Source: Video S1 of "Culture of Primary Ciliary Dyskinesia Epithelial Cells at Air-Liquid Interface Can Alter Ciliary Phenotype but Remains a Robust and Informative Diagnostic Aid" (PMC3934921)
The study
The authors compare cilia of human nasal epithelial cells, from patients referred for PCD testing, before and after the cells are regrown and re-ciliated in ALI culture. They use high-speed video and electron microscopy.

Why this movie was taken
It is an example from a subject in whom PCD was finally excluded. The caption says "before and after ALI culture", but Video S2 is described as the same subject after culture, so this file is probably the fresh nasal brushing before culture; this is not certain. Ciliated epithelium was imaged live at 37°C in buffered medium with a x100 objective. Single greyscale transmitted-light view, no fluorescent marker or labels. Recorded at 500 frames per second and played at 30, so motion is slowed about 17-fold if every recorded frame was kept. No scale bar; which of the two centres filmed it is not stated.

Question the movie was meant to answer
Do the cilia on this sample move, and what are their beat pattern, sweep and coordination with their neighbours?

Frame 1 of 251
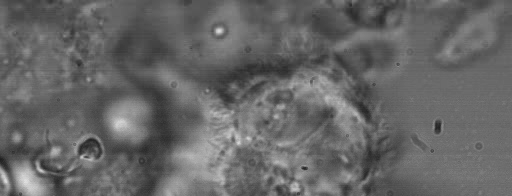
A rounded cluster of human nasal epithelial cells, probably brushed straight from the nose, carries motile cilia on its outer surface. The cilia show by refraction alone as fine, hair-like fringes, clearest on the flank facing the blurred cells and more faintly on the opposite side. The cluster has probably curled up after detaching, as brushed strips often do, leaving its apical faces outward.

In healthy airway, each ciliated cell bears a couple of hundred cilia, each built on a 9+2 axoneme. Dynein arms use ATP to slide neighbouring microtubule doublets, and the radial spokes and central pair help turn that sliding into a planar bend: a stiff, fast forward stroke and a curled recovery. Neighbours beat slightly out of phase, and the resulting waves move mucus, typically at about 10 to 15 beats per second at 37°C. PCD mutations can stop, stiffen or distort this beat, but infection and brushing damage can do the same, hence the interest in regrown cells.

Here the cilia are present and erect, but many lean at different angles and the fringe looks uneven. That could mean different beat phases, disordered orientation or patchy loss. One frame cannot separate moving cilia from static ones, so motility remains open.

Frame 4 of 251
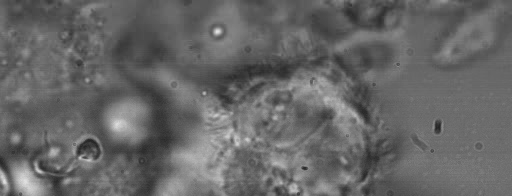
The cilia are probably moving, although this interval captures only a sliver of a beat. On the flank facing the blurred cells, the fringe changes its pattern and the shafts show as more distinct, nearly parallel streaks in places, while the cell bodies behind them keep their shape. That fits axonemes bending as dynein slides their doublets. A slight focus change could also sharpen the shafts, and no single cilium can be followed through a stroke.

If every recorded frame was kept, only 6 ms have passed, under a tenth of a normal cycle at 10 to 15 Hz, so a small change is expected even from healthy cilia. A small particle beside the fringe and the loose cells nearby shift slightly the same way. Cilia-driven flow could carry them, but so could drift of the preparation, since the cluster also shifts a little. Sweep, frequency and coordination remain unread.

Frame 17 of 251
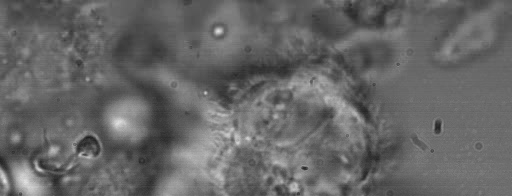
The cilia are now more clearly bending, and on more than one face of the cluster. On the flank facing the blurred cells, the shafts swing toward the top face and settle into a near-horizontal comb by about frame 10. The brush-like tuft on the top face stands erect at first, then slants toward the blurred cells and becomes less distinct, and the fringe on the opposite flank also rearranges. The cell bodies barely move, so a focus change or whole-sample drift is a weaker explanation than dynein-driven sliding turned into bends.

If every recorded frame was kept, this interval lasts 26 ms, roughly a quarter to two-fifths of a cycle at 10 to 15 Hz. It therefore need not contain a full stroke, and power and recovery strokes cannot yet be told apart. No wave is traceable between neighbouring cilia.

The particle beside the fringe only wavers, but the loose rounded cell keeps sliding through the interval, by about a tenth of its own width relative to the cells around it. That is more than the shared shake of the preparation, so local fluid movement is possible, though not sustained flow.

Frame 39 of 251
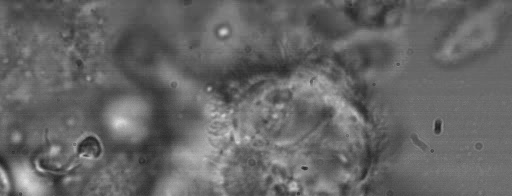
The cilia on different faces of the cluster are bending on different schedules, as expected when each patch runs its own dynein-driven cycle. On the flank facing open medium, a bundle leans progressively away from the top face, then flicks back toward it at about frames 29 to 37. If every recorded frame was kept, that flick takes only about 16 ms, so the two directions of this beat differ in speed; in healthy airway cilia the quicker one is usually the effective stroke, so this may be it.

On the top face the shafts are indistinct early, then stand up again as fine, upright hairs nearer the blurred cells. The flank facing the blurred cells leaves its comb within about 16 ms, at frames 20 to 28, and keeps a clumped posture for the rest of this 44 ms interval. Cilia coming into focus could contribute to the hairs, but not to the directed swings.

A bright body above the top face and the particle beside the fringe creep toward the cluster, by more than its own slight movement. That suggests local fluid movement, probably cilia-driven, but not yet sustained transport.

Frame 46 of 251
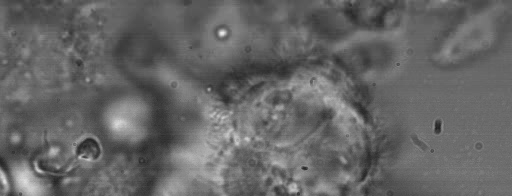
The cilia on the top face are leaving the upright posture they had just reached, as expected if their axonemes are going straight into the next bend. Their long, separate hairs lose definition over a few frames and become a paler, fuzzier tuft. If every recorded frame was kept, this took about 14 ms, or 14 to 20 percent of a cycle at 10 to 15 Hz. That is brisk enough for part of a stroke, but shafts swinging out of the focal plane would look similar, so the stroke cannot be named.

The cilia on the flank facing the blurred cells stay in the tilted, clumped posture they had already entered, and only regroup into finer, stacked streaks. They are dwelling between swings while the top face moves, which again shows that the two patches are at different points in their beats. Fine shafts still project from the open-medium flank, with only modest rearrangement. The cell bodies hold still, so the cilia are driving these changes locally.

The bright body and loose rounded cell move very little beyond the shared shake of the preparation, adding no real evidence for transport.

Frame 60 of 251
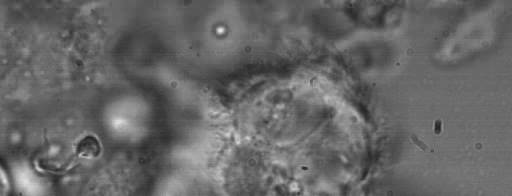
The cilia on the top face are bending again and have not stopped after losing their upright posture. The pale, fuzzy tuft resolves into fine, slanted shafts by the second half of the interval, with more of them showing toward the open-medium side. If every recorded frame was kept, this took 28 ms, roughly 28 to 42 percent of a cycle at 10 to 15 Hz. Repeated changes of posture fit ongoing dynein-driven beating, but no one cilium can be followed, so sweep and stroke type remain unread.

On the flank facing the blurred cells, the stacked, tilted shafts swing back toward a flatter comb. At its upper shoulder, darker shafts come to project toward the nearby particle, which loses its bright centre, probably by moving out of focus or being screened by them.

The bright body keeps creeping away from the cluster, and the loose rounded cell shifts slightly, while the cluster stays nearly still. This modestly supports slow local flow, though cilia need not be its source.

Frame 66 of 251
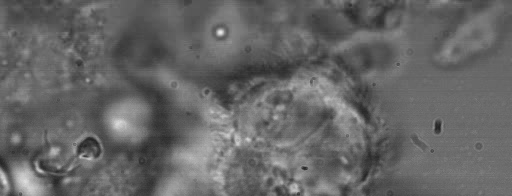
The cilia on the flank facing the blurred cells are holding the comb posture they had just reached. Their shafts stay near-horizontal, and the darker shafts at the upper shoulder remain extended toward the nearby particle, so this patch pauses near one end of its swing. If every recorded frame was kept, this is 12 ms, about 12 to 18 percent of a cycle at 10 to 15 Hz.

The particle becomes a larger, dark-centred ring while the shafts are still beside it. A particle passing to the other side of the focal plane would look like this, so movement through focus explains it better than cilia screening it. Fluid stirred by these cilia could have pushed it there.

On the top face, the slanted shafts keep changing, soften and regroup, so that patch is in mid-swing while its neighbour dwells. No travelling wave links them.

The bright body stops creeping outward and jumps briefly toward the cluster at about frame 63. The cluster and distant cells make the same jump, so this is a shake of the preparation and says nothing about flow.

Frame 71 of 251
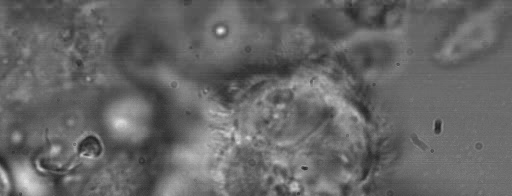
The cilia on the flank facing the blurred cells are still dwelling in the comb. The shafts change little, and the patch was last in this posture at about frames 10 to 16, with one full departure and return in between. That gap is about 54 frames, so if every recorded frame was kept, one beat takes about 108 ms, or 9 Hz. This is close to the average of 10 Hz reported for brushed nasal cilia from healthy children (PMC7545929). The beat includes a hold of about 20 ms in the comb.

The nearby particle shrinks from its dark ring toward a small spot while the comb is still in place. That fits a return through focus and leaves little for screening by the shafts to explain.

Fine shafts become slightly more distinct on the top face and open-medium flank, but 10 ms is too short to follow a stroke there.

The bright body trembles with the cluster and the distant cells in this interval, so that small motion is a shared shake and not transport.

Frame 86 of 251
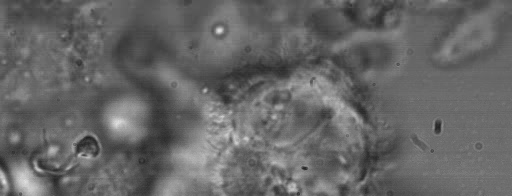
The cilia on the flank facing the blurred cells are swinging out of the comb, and quickly. Their nearly horizontal shafts tilt and gather into short, clumped streaks between about frames 72 and 80, which is about 16 ms if every recorded frame was kept, then hold that posture. They had taken longer to enter the comb, so the bend seems to be faster in one direction, as in a beat with distinct effective and recovery strokes. The nearby particle turns into a bright point just as the swing begins and stays bright, so its cycle seems tied to this patch.

On the open-medium flank a bundle leans slowly away from the top face, and on the top face the hairs pass through a paler, fuzzier tuft. Dynein-driven bending on several faces is well supported, with each patch at its own stage.

The loose rounded cell slides out and back while the cluster moves less, which fits pulsing local flow. Only the late step shared by the bright body, the distant cell and the cluster is a shake of the preparation.

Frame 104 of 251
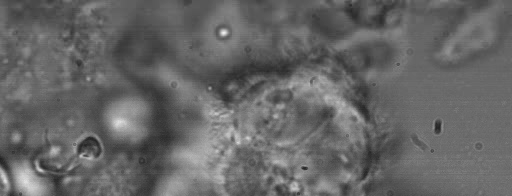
The cilia on the flank facing open medium flick back toward the top face at about frames 95 to 102. A dark bundle that had leaned the other way becomes distinct, swings through and fans out within about 16 ms, if every recorded frame was kept. It made the same quick move at about frames 29 to 37, so this patch repeats about every 66 frames, or 7 to 8 Hz, with a fast return and a much slower lean between. The fast phase is probably the effective stroke.

On the top face, upright hairs slant toward the blurred cells, as they did at about frames 1 to 14 and 45 to 57, which suggests a shorter cycle of about 46 frames, or 11 Hz. The flank facing the blurred cells holds its clumped posture almost throughout and only starts to open at the end. The three patches therefore run at different rates and cannot stay in step.

The bright body and the particle move toward the cluster, the bright body well beyond the shared shake of the preparation. With its earlier outward creep, this looks like fluid pushed back and forth.

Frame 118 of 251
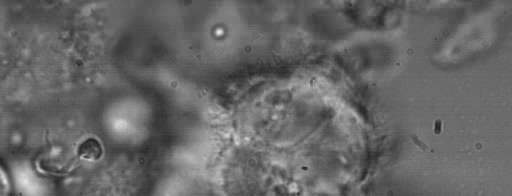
The cilia on the flank facing the blurred cells swing into the comb again and hold it, and they are probably moving material beside them. Their clumped streaks open from about frame 104 and form near-horizontal shafts by about frame 113, about 50 frames after the previous comb formed. If every recorded frame was kept, that again puts this patch near 9 to 10 Hz.

The nearby particle dims as the comb opens, just as it did in the last swing into the comb, then shifts outward and along the flank while still out of focus. The bright body also reverses and creeps away from the cluster, by much more than the cell bodies move. Whole-sample drift cannot explain such unequal displacements, so flow or direct pushing by ciliary tips is likely. Both objects have now gone out and back, so this is oscillation in time with the beat and not steady transport.

On the top face, the slanted fringe passes through a pale tuft to shorter hairs, and shafts stay splayed on the open-medium flank. Each patch is still at its own stage.

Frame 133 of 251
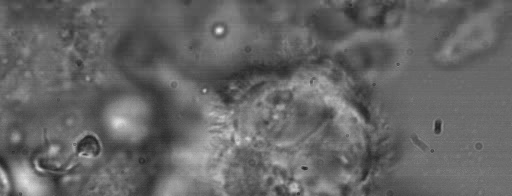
The cilia on the flank facing the blurred cells hold their comb for the first part of the interval, then swing out of it into tilted clumps at about frames 126 to 134. If every recorded frame was kept, the exit takes about 16 ms, the same quick move this patch made about 54 frames earlier. Such regularity is what a repeating dynein-driven cycle should produce. Fine, upright hairs become clearer on the top face, and several slender shafts stand apart on the open-medium flank.

The particle beside the fringe sharpens to a bright point as the shafts leave. It has now faded and sharpened in time with two successive beats, so it probably rides up and down through the focal plane in fluid that this patch pushes back and forth.

The loose rounded cell shifts away from the cluster by about a tenth of its own width, mostly before the particle brightens, then nearly stops, while the cluster stays put. Local flow fits this better than a shake of the preparation, but it is a small step and not sustained transport.

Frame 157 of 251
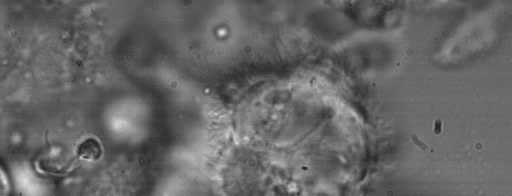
The cilia on the top face sweep toward the blurred cells again. Shaft tips that start near the middle of the face move steadily that way over about frames 133 to 148, which is 30 ms if every recorded frame was kept, and long, nearly upright hairs then stand nearer the blurred cells. The same sweep took place about 46 frames before, so it belongs to this patch's own stroke, at about 11 Hz. It is not evidence of a metachronal wave passing from cell to cell.

On the flank facing the blurred cells, the shafts stay clumped nearly to the end, dwelling between swings. Those on the open-medium flank lean slowly away from the top face, in the slow part of their cycle. The three patches have drifted to a new alignment, as expected if they beat at different rates.

The bright body and loose rounded cell move back the same general way, mostly in one mid-interval step, and by much more than the cluster. Pulsing fluid explains that better than a shake of the preparation, though it is not steady transport.

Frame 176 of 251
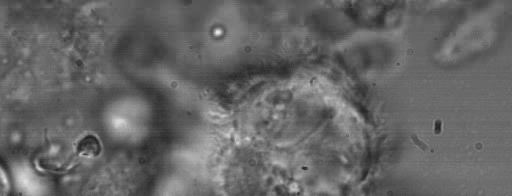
The cilia on two flanks make their strokes in this interval, probably still powered by dynein. On the flank facing the blurred cells, tilted clumps open into a near-horizontal comb by about frame 167, about 54 frames after the last one, and hold it as fewer, thicker, curved streaks at the upper shoulder. On the open-medium flank, a bundle flicks toward the top face at about frames 167 to 175, again within about 16 ms if every recorded frame was kept, and about 70 frames after its last flick. On the top face, upright hairs sharpen early, soften and give way to short, slanted tips. Each patch therefore keeps its own rhythm, and no wave links them.

The particle fades to a dark-ringed blur as the comb forms, for the third time in three beats, which fits a bob through focus driven by this patch. The bright body creeps away from the cluster, and the loose rounded cell slides nearly as far in another direction, while the cluster barely moves. Unequal directions favour local flow over rigid drift, though not sustained transport.

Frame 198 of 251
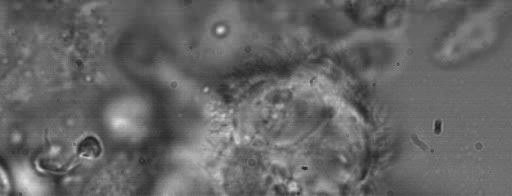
The cilia on the flank facing the blurred cells are bending again, and the fluid beside them is probably being stirred. Their thick, curved streaks leave the comb at about frames 180 to 188, about 16 ms if every recorded frame was kept, and the shafts then stay tilted and clumped. This is the same quick exit as in earlier beats. On the top face, fine shafts lean progressively toward the blurred cells through the second half, about 48 frames after their last such sweep. Shafts on the open-medium flank remain splayed as they begin their slow lean.

A tiny speck off the fringe facing the blurred cells moves outward, mostly early, then nearly stops, turning from dark to bright as it crosses focus. The particle nearer the cilia brightens at the start and then edges along the flank toward the top face. These different paths favour local, three-dimensional flow over rigid drift. The particle brightens just before the comb breaks up, as in earlier beats, so it is probably carried by fluid that this patch moves back and forth.

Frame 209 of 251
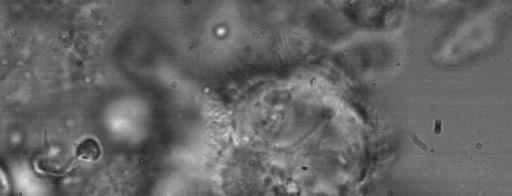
The cilia on the top face are straightening again, so this patch is still cycling, probably as dynein sliding switches from one side of each axoneme to the other. The slanted, fuzzy tuft present at the start begins to lengthen about a third of the way through. By the end it shows long, fine, nearly upright hairs. If every recorded frame was kept, this is 22 ms, about a quarter of this patch's 92 ms beat. Similar upright hairs stood here at about frames 157 to 161, about 48 frames before, which fits one beat at about 11 Hz.

On the flank facing the blurred cells, short streaks regroup only modestly, so that patch dwells in its clumped posture. The shafts on the open-medium flank stay splayed and lean slowly away from the top face. The three patches remain out of step.

The bright body shifts toward the cluster and the loose rounded cell slides along a different line, mostly early, while the cluster edges slightly the other way. Such unequal motion fits pulsing local flow better than a shake of the preparation, but it is small and not transport.

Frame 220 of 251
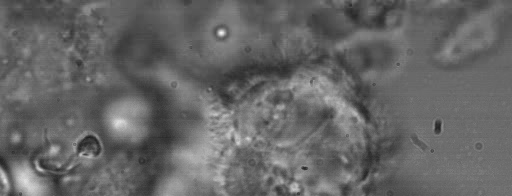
The cilia on the top face are leaving their upright posture again, probably as dynein-driven sliding starts the next bend. Their long, fine hairs stay distinct early, lose definition from about mid-interval and end as a shorter, fuzzy fringe. If every recorded frame was kept, this is 22 ms, about a quarter of this patch's beat. On the flank facing the blurred cells, clumped streaks open late toward a near-horizontal comb, about one 108 ms beat after the last opening, while the bundle on the open-medium flank is late in its slow lean and blurs.

The particle beside the fringe edges toward the cluster and fades from a bright point to a dim, dark-ringed dot as the comb opens. It has done so in each of this patch's last four swings, so it is moving through focus in time with the beat.

The bright body creeps toward the cluster's top face while the loose rounded cell slides the opposite way, by more than a tenth of its width, and the cluster stays put. Rigid drift cannot do this, so local, recirculating flow driven by these cilia gains support.

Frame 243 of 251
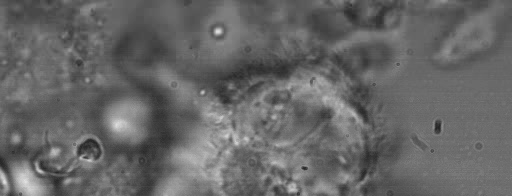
The cilia on all three faces go through strokes near the end of the recording, with no sign of stopping. The flank facing the blurred cells completes its comb by about frame 226, holds it, then swings out to clumps at about frames 236 to 244. The bundle on the open-medium flank makes its quick flick toward the top face at about frames 235 to 241, about 66 frames after its last. On the top face the short, fuzzy fringe rises into distinct hairs, then slants toward the blurred cells. If every recorded frame was kept, this is 46 ms, about half a beat for the 9 Hz flank and a third for the 7 to 8 Hz one, so the near-coincident strokes here are chance alignment of different rhythms.

The particle beside the fringe is a dark ring while the comb is held and returns to a bright point as the shafts leave, again fitting a beat-driven bob through focus. The bright body drifts away from the cluster. The loose rounded cell slides out and then back by about a fifth of its width, while the cluster moves far less. Pulsing flow, probably ciliary, explains these movements, but the reversals still do not show steady transport.

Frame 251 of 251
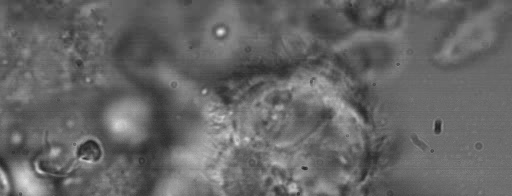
The cilia are still cycling as the recording ends, so dynein is probably still driving this epithelium without a pause. On the top face the shafts lean toward the blurred cells and become clearer toward the middle. The flank facing the blurred cells dwells in its clumped posture after its last swing. On the open-medium flank the upper shafts soften as lower ones stand out. If every recorded frame was kept, this is 16 ms. The bright body and the particle shift slightly toward the cluster, as they do whenever the comb is absent.

Over the whole recording, about half a second on that timing, each face repeats its own sequence of postures. The flank facing the blurred cells beats at about 9 Hz, the middle of the top face at about 11 Hz and the open-medium flank at about 7 to 8 Hz. These rates lie near those of healthy nasal cilia and argue against immotile cilia. Neighbouring shafts move together within a patch, but patches at different rates cannot form one wave. Full bend shape stays unreadable, so this movie alone cannot exclude a subtler PCD beat defect; regrown cells help test that.

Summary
Human nasal ciliated cells move fluid with motile cilia, whose dynein arms use ATP to slide microtubule doublets; axonemal linkages turn sliding into bends. Here a rounded cluster, probably from a fresh brushing, carries cilia on at least three faces. If every recorded frame was kept, the movie spans about 0.5 s.

Each face repeated its own regular beat while the cell bodies stayed almost still. The flank facing the blurred cells swung into a near-horizontal comb, held it and left it again every 54 frames (108 ms, about 9 Hz), with combs at about frames 10–16, 63–71, 113–124, 167–178 and 224–234. The middle of the top face swept its tips toward the blurred cells every 46 frames (92 ms, about 11 Hz). A bundle on the open-medium flank leaned slowly away from the top face for about 100 ms, then flicked back in about 16 ms, every 67 frames (about 7.5 Hz), at frames 29–37, 95–102, 167–175 and 235–241.

Nearby objects swung back and forth at 9 to 10 Hz by more than the shared shake of the preparation. The particle beside the comb-forming flank went out of focus each time the comb formed. This is probably fluid pushed by the cilia, but the motion reversed each beat and steady transport was not shown.

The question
The movie answers much of it. The cilia move, repeatedly and on all three faces, at about 7.5 to 11 Hz on the stated frame rate. Healthy nasal cilia average about 10 Hz in one series of children and about 13 Hz in a European one (PMC7545929), so these are normal to slightly slow. Generalised immotility is excluded for these faces, although single immotile cilia could be hidden among moving ones. In Video S2, described as the same subject after culture, patches beat at about 12.5 to 16 Hz; in Video S4, a PCD subject with static cilia, no such rhythm appears.

Sweep is only partly answered. The open-medium bundle is clearly faster in one direction, as expected of an effective and a recovery stroke, but the full bend of one cilium cannot be followed. Coordination is local: adjacent shafts on the upper part of the flank facing the blurred cells move together with almost no delay, while different patches beat at different rates, so no single metachronal wave can run around the cluster. This clip alone cannot exclude a subtler PCD defect or separate it from damage.

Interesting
1. The middle of the top face beats at 11 Hz, while its side nearest the blurred cells and the adjoining flank beat at about 9 Hz. Neighbouring cells may each set their own rate, with fluid coupling too weak to lock them; brushing damage could also separate them. Confidence is high for the different rates, low for the cause. Longer recordings with cell borders labelled, before and after culture, would test it.

2. The particle, bright body and loose cell oscillate at the beat rate without net travel (for example frames 86–118 and 220–243). Curved faces beating out of step may churn fluid instead of clearing it. Confidence is high for the beat-linked motion, moderate for ciliary flow as its source. Tracer beads in three dimensions, before and after reversibly stopping the cilia, would test it.

3. The cluster hardly moved, though some healthy ciliated nasal spheroids spin while others do not (PMC5364668). It may be tethered or wedged, or its faces' thrusts may cancel or be weak. Confidence is high for the stillness, low for the reason. Free the cluster, track its rotation and measure its ciliary orientation by electron microscopy.

